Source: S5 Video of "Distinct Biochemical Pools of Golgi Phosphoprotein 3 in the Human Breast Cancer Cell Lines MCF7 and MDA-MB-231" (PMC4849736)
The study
The authors compare the biochemical and cellular properties of GOLPH3, a peripheral Golgi membrane protein considered an oncoprotein, in two human breast cancer lines (MCF7 and MDA-MB-231) and a non-tumorigenic human breast line (MCF 10A).

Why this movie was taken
As a comparison for movies of GFP-GOLPH3, the authors filmed other GFP-tagged proteins that are incorporated in membrane trafficking pathways at the Golgi. Here live cells transiently express GFP-Rab6A (shown in grey; brighter means more GFP signal). Three labelled panels, left to right: MCF10A, MDA-MB-231, MCF 7. No drug treatment is mentioned. Fluorescence microscopy, 63x oil objective, 37°C, 14-18 h after transfection. The printed clock (minutes:seconds) runs from 00:00 to 00:29 over 120 frames, so about 0.25 s per frame if evenly spaced. No scale bar is visible in the frames.

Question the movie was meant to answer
How do GFP-Rab6A-labelled structures behave over time in each cell line, and how do the three lines compare?

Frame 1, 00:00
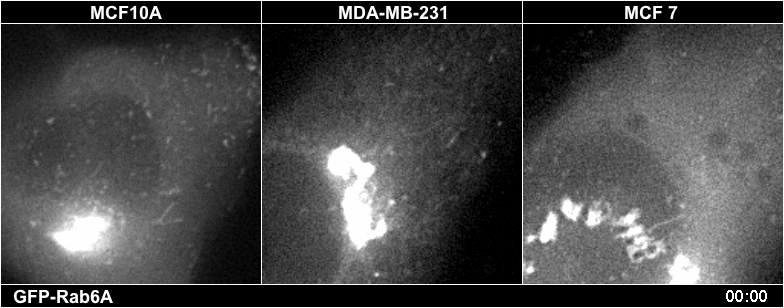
Rab6A is a small GTPase that cycles between cytosol and membrane. In its GTP-bound form it sits on trans-Golgi membranes and on the carriers that leave them; after GTP hydrolysis, GDI returns it to the cytosol. Work in other cells shows that membrane-bound Rab6 recruits kinesin and, through BICD adaptors, dynein, so its carriers run along microtubules toward the cell surface, and some Golgi-derived tubules return to the ER. Filming at about four frames per second can show whether such carriers form and travel similarly in the three lines.

At the start, GFP-Rab6A is concentrated on the Golgi in all three cells, above a dim haze that is probably the cytosolic pool. The MCF10A cell holds a compact Golgi beside its nucleus, with short tubules nearby and many dots and rods in the outlying cytoplasm, probably carriers already released. The MDA-MB-231 Golgi is an elongated, looped ribbon with fewer carriers around it, including one drawn-out streak. In the MCF7 cell the Golgi appears as separate elements arranged in an arc at or over the nucleus, some ring-shaped; a thin tubule extends from one, and few free carriers stand out from the haze. Because one cell represents each line and expression is transient, these differences may reflect the individual cell or its GFP level. Direction of travel cannot be read yet.

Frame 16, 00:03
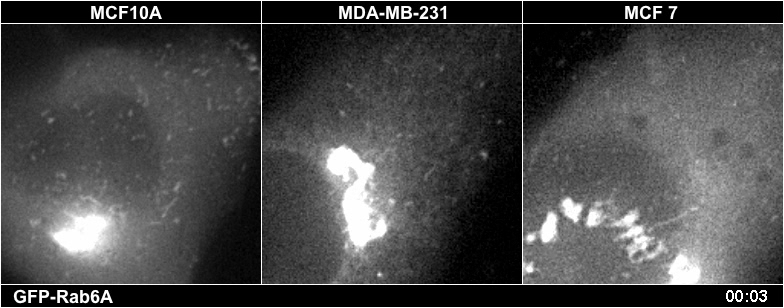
Small Rab6A membranes move within seconds while the Golgi they surround keeps its form, as expected if motors pull carriers and the larger ribbon stays anchored near the nucleus. In MCF7, the attached tubule keeps its length for about three seconds while a bright dot beside it drifts to its tip. The tip then brightens and starts outward, so by the end the tubule is about a third longer. The dot may have joined the tubule or only crossed it. Either way growth is sudden rather than slow, as if a motor engaged. The Golgi elements stay separate.

In MDA-MB-231, the drawn-out streak does not leave. It dims for about a second, probably slightly out of focus, then can be followed along its own axis toward the ribbon. Traffic is therefore not only outward, and dynein would be the likely motor. A bright dot beside the ribbon barely moves, and the small flank loop breaks up into puncta.

In MCF10A, the tubules beside the Golgi become shorter and beaded, which could be bending, fission or a change in focus, while many carriers near the cell edge shift only a little.

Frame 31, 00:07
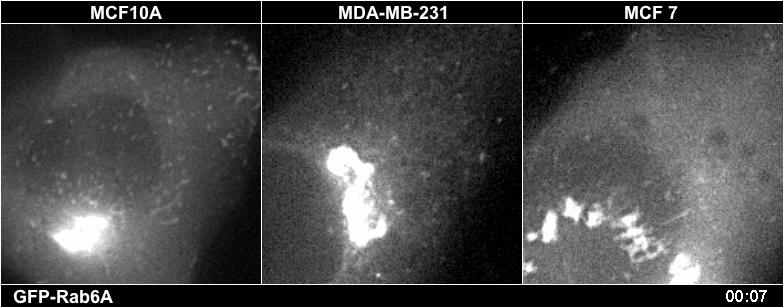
Rab6A tubules leave the Golgi by breaking as well as by growing. In MCF7, the tubule goes on extending at a steady rate to nearly twice its first length by about 00:06. Within a quarter of a second the continuous thread then ends far short of this tip, while a faint bright fragment lingers beyond it. The loss is too abrupt for smooth withdrawal and the fragment stays outside, so breakage of the far end fits better than recoil. About a second later a dark gap opens between the thread and its Golgi element, which stays in focus. Both ends therefore look free, as expected after fission, which in other cells depends on Rab6 recruiting myosin II (PMC5665954). A dim link below detection cannot be excluded. Faint short projections beside a neighbouring element change shape, perhaps trial tubules.

In MDA-MB-231, the inward-moving carrier stops about halfway to the ribbon and shortens to a dot for over two seconds, a pause between runs. A peripheral dot barely moves.

In MCF10A, the rods beside the Golgi become longer, curved, roughly parallel tubules, as if stretched along shared microtubules.

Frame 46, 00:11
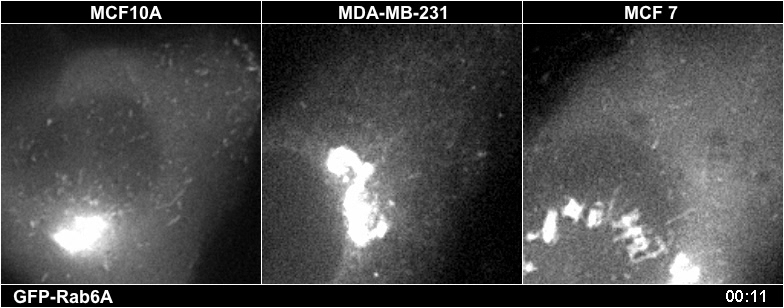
Rab6A membranes near the Golgi now behave in two ways, some lingering and others appearing quickly, so motor engagement is probably intermittent. In MCF7, the thread that separated from its Golgi element hangs in place with a clear gap at its base, neither withdrawing nor leaving. It may be held on a microtubule without active pulling. The fragment beyond its outer end lingers for several seconds and fades. A new thin projection becomes clear beside a neighbouring element and lengthens over about a second or two, so tubule formation is not limited to one site. In the last half second a bright streak appears at the nuclear edge and is already stepping inward.

In MDA-MB-231, the inward carrier makes another short advance, stretches into a rod, and then holds almost still for over two seconds. Stretching just before a halt could mean that motors pull one end while the other is held. The flank dot stays put.

In MCF10A, the long curved tubule beside the Golgi persists. A gap opens near its far end for about a second and then looks closed again, so the gap need not have been fission.

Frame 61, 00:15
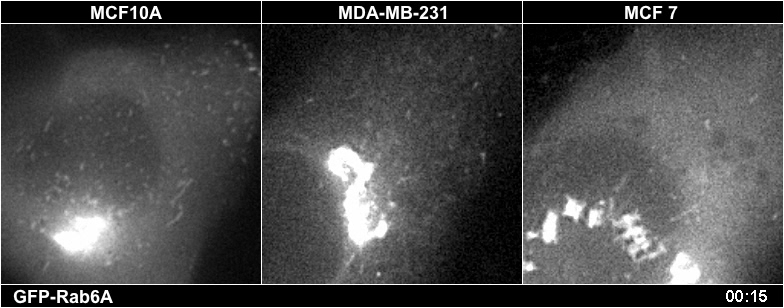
Rab6A carriers move inward as well as outward, and MCF7 now gives a clear case. The streak at the nuclear edge runs steadily across the nuclear region for about three seconds toward the Golgi element that carries the newer projection. By about 00:14 carrier and projection lie in line and look like one long thread. This suggests contact, although fusion is not resolved. Dynein would be the likely motor, since in HeLa cells most Rab6 vesicles run outward and only a small fraction inward (PMC7710357). The older, separated thread remains in place.

A second rod in the MCF7 outer cytoplasm advances along its long axis, away from the cell edge, for about three seconds and then halts beside a dark, round organelle that excludes GFP.

In MDA-MB-231, the stalled rod fades and starts toward the ribbon again. A dot appears at the ribbon's end near the nucleus, followed within about a second by a streak beyond it, suggesting departure, although these could be separate carriers. The flank dot stays put.

In MCF10A, the rods beside the Golgi form a longer curved thread, then a straight rod and a curved piece that both persist.

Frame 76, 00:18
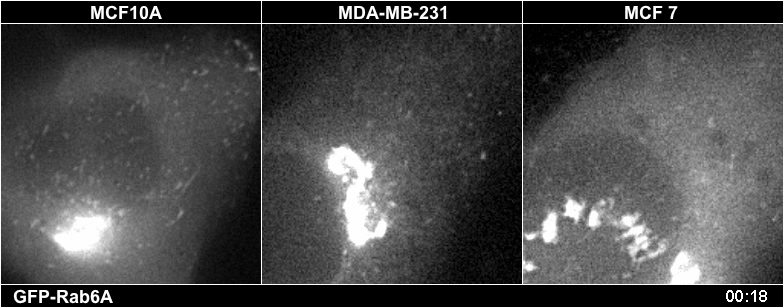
Two inward-moving Rab6A carriers now reach the Golgi, in different cells. In MCF7, the carrier lying in line with the projection shortens toward its element over about a second, until only a small dot remains beside the Golgi. This fits delivery into the Golgi, but fusion is not resolved. The older, separated thread bends at its outer end into a hook, then its Golgi-facing end fades, so it does not return to the element it came from. The rod in the outer cytoplasm stays parked beside the dark organelle throughout, perhaps tethered there or with its motors disengaged.

In MDA-MB-231, the carrier that has approached by runs and pauses covers the last stretch to the ribbon's flank and is lost against it. A slow, interrupted dynein run would explain the approach. A bright dot beyond the ribbon's lower end, still until now, dims within about a second, by leaving focus or losing its Rab6A. The flank and peripheral dots hold position.

In MCF10A, a straight rod, a shorter parallel rod and a curved piece persist beside the Golgi. A short carrier at the Golgi's nuclear side creeps outward. Carrier number does not clearly fall in any cell.

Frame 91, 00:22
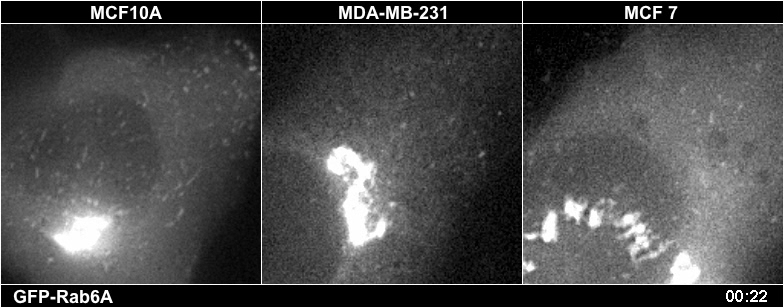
Rab6A traffic continues at much the same level, with long pauses beside active movement. In MCF7, the rod beside the dark organelle stays parked, for about seven seconds in all, while smaller dots come and go around it. A stop this long suggests a tether or inactive motors rather than a brief obstacle. A thin extension at the end of the Golgi arc reaches toward the neighbouring bright element, but a true connection is uncertain.

In MDA-MB-231, a streak in the outlying cytoplasm starts toward the ribbon's shoulder during the last second. A dot beside the ribbon also shifts toward it and is then lost. Both suggest inward, probably dynein-driven traffic. The flank dot stays put, while the peripheral dot changes shape and brightness without travelling far.

In MCF10A, the straight rod beside the Golgi is present throughout and slides slightly outward along its own axis, with shorter rods lined up behind it. This fits membranes sharing a microtubule track. Over the nuclear region, the carrier that began near the Golgi edge lengthens into a rod and continues slowly outward.

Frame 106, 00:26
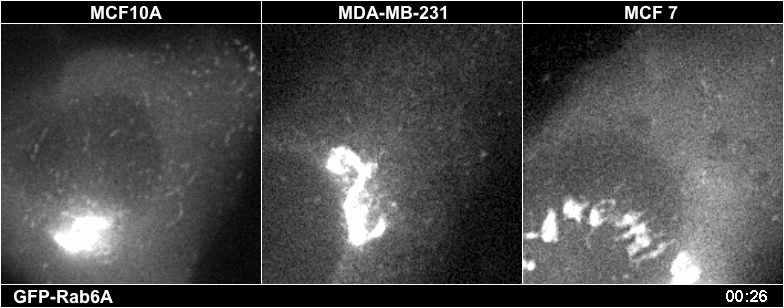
A long-paused Rab6A carrier now restarts in the opposite direction. In MCF7, the rod leaves the dark organelle and moves toward the cell edge, reversing its earlier inward course. A switch from dynein to kinesin is likely. In other cells Rab6 vesicles can reverse, with both motor types on one vesicle (PMC7710357). Meanwhile one Golgi element sends out a thin, curved tubule toward the inside of the arc. It grows over about two seconds and remains attached, so tubules can form on either side of these elements. The extension at the arc's end persists without visibly joining its neighbour.

In MDA-MB-231, the inward streak reaches the ribbon's shoulder after about two seconds of travel, and a bright spot then stays there. This is the best evidence in this cell for a carrier meeting the Golgi, but docking and fusion cannot be told apart. Puncta along the flank rearrange, while the flank and peripheral dots stay put.

In MCF10A, curved and straight rods remain beside the Golgi, and a longer rod continues slowly outward over the nuclear region, probably in cytoplasm above or below the nucleus.

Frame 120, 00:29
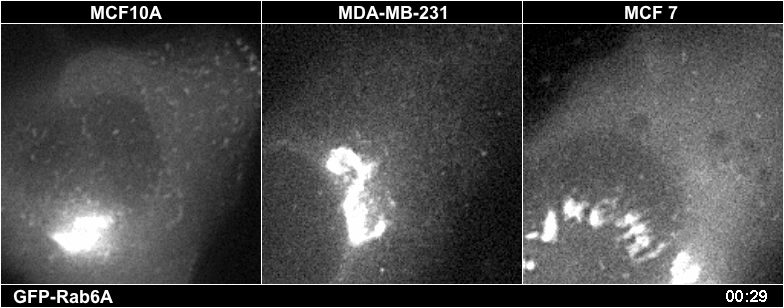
Rab6A tubules can break away from the Golgi and leave as free carriers. In MCF7, the curved tubule inside the arc loses its visible link to the Golgi element within about a second. A short thread then moves steadily farther away and is still visible at the end, as expected if motor pulling and fission release it, although the cut itself is not resolved. In the outer cytoplasm, the restarted rod continues almost to the cell edge. Another element briefly extends a thin projection from its outer side.

In MDA-MB-231, a second streak edges toward the ribbon's shoulder and stalls before fading, and the spot at the shoulder then flattens against the ribbon. A dot brightens beyond the ribbon's lower end, close to where an earlier dot dimmed, perhaps the same one returning to focus. The bright ribbon looks smaller than at the start, but slow dimming would do this without remodelling.

In MCF10A, the straight rod is lost while the curved piece lengthens into a hook that lasts to the end, and the rod over the nucleus is still moving outward. All three cells keep their Golgi layout, but one cell per line cannot establish differences in rate.

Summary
GTP-bound Rab6A marks trans-Golgi membranes and the tubules and vesicles that leave them; in other cells it recruits kinesin and, through BICD adaptors, dynein. Over 29 s, Rab6A carriers ran, paused and changed shape while each Golgi kept its overall layout: compact in MCF10A, a looped ribbon in MDA-MB-231, an arc of blocks in MCF7. Some carriers came and went within seconds; others lasted ten seconds or more.

In MCF7, a tubule extended in a burst from about 00:03 to 00:06, then broke at its far end and, by 00:07, separated from its Golgi element; a second tubule formed by 00:26 and was released by 00:29. Another carrier crossed the nuclear region inward from 00:11 and drew up to the Golgi by about 00:16. A rod ran away from the cell edge, parked for about seven seconds beside a dark organelle, then reversed and travelled toward the edge (00:22–00:29). In MDA-MB-231, one carrier approached the ribbon by runs and pauses from 00:00 to about 00:18, and a faster one reached its shoulder by about 00:24. In MCF10A, rods and curved tubules persisted beside the Golgi, and one carrier crept outward from about 00:15. Motors, microtubules, fission and fusion were not seen directly.

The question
The movie answers this partly. In every line, mobile dots, rods or tubules surround a Golgi that stays in place. The 00:03–00:07 frames show tubule growth and breakage best, 00:11–00:15 inward transport, and 00:22–00:29 reversal and release. The cells differ in Golgi layout and visible traffic: about 55 distinct spots per frame could be counted away from the Golgi in MCF10A, against roughly 13 in MDA-MB-231 and 17 in MCF7, where attached tubules were easiest to follow. MCF10A also has the least image noise, so part of this gap is detection. No overall lull or rise in carrier number was found. These differences cannot be assigned to the lines, or to malignancy, because there is one cell per line and expression level, focus and haze differ. Speeds in micrometres cannot be given without a scale bar. An MCF7 cell in the GFP-GOLPH3 movie also has an arc of bright blocks at the nucleus and long thin tubules, so this layout is not unique to the Rab6A cell.

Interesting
1. The clearest long tracks in MCF7 and MDA-MB-231 include inward runs to the Golgi, although in HeLa cells most Rab6 vesicles run outward (PMC7710357). I am confident of the direction, less so of the cause: dynein is likely, and selection of easy tracks could exaggerate the share. Imaging with labelled microtubules and BICD2 or dynein depletion would test it.

2. The MCF7 Golgi blocks keep their arrangement, and several form their own tubules. Carrier formation may therefore not need a continuous ribbon. I am confident of the tubules, less so of the separation, since links could be dim or out of focus. Volume imaging with GM130 and TGN46, plus photobleaching of one block, would test connectivity.

3. A peripheral dot in MDA-MB-231 stays within a few of its own widths for the whole movie, and the MCF7 rod parks for seven seconds before restarting. Both could be tethered. In melanocytes, ELKS depletion roughly halves the pausing of Rab6 vesicles (PMC5474736). The immobility is sure, its cause a guess. TIRF imaging with a secretory cargo and ELKS depletion would test it.

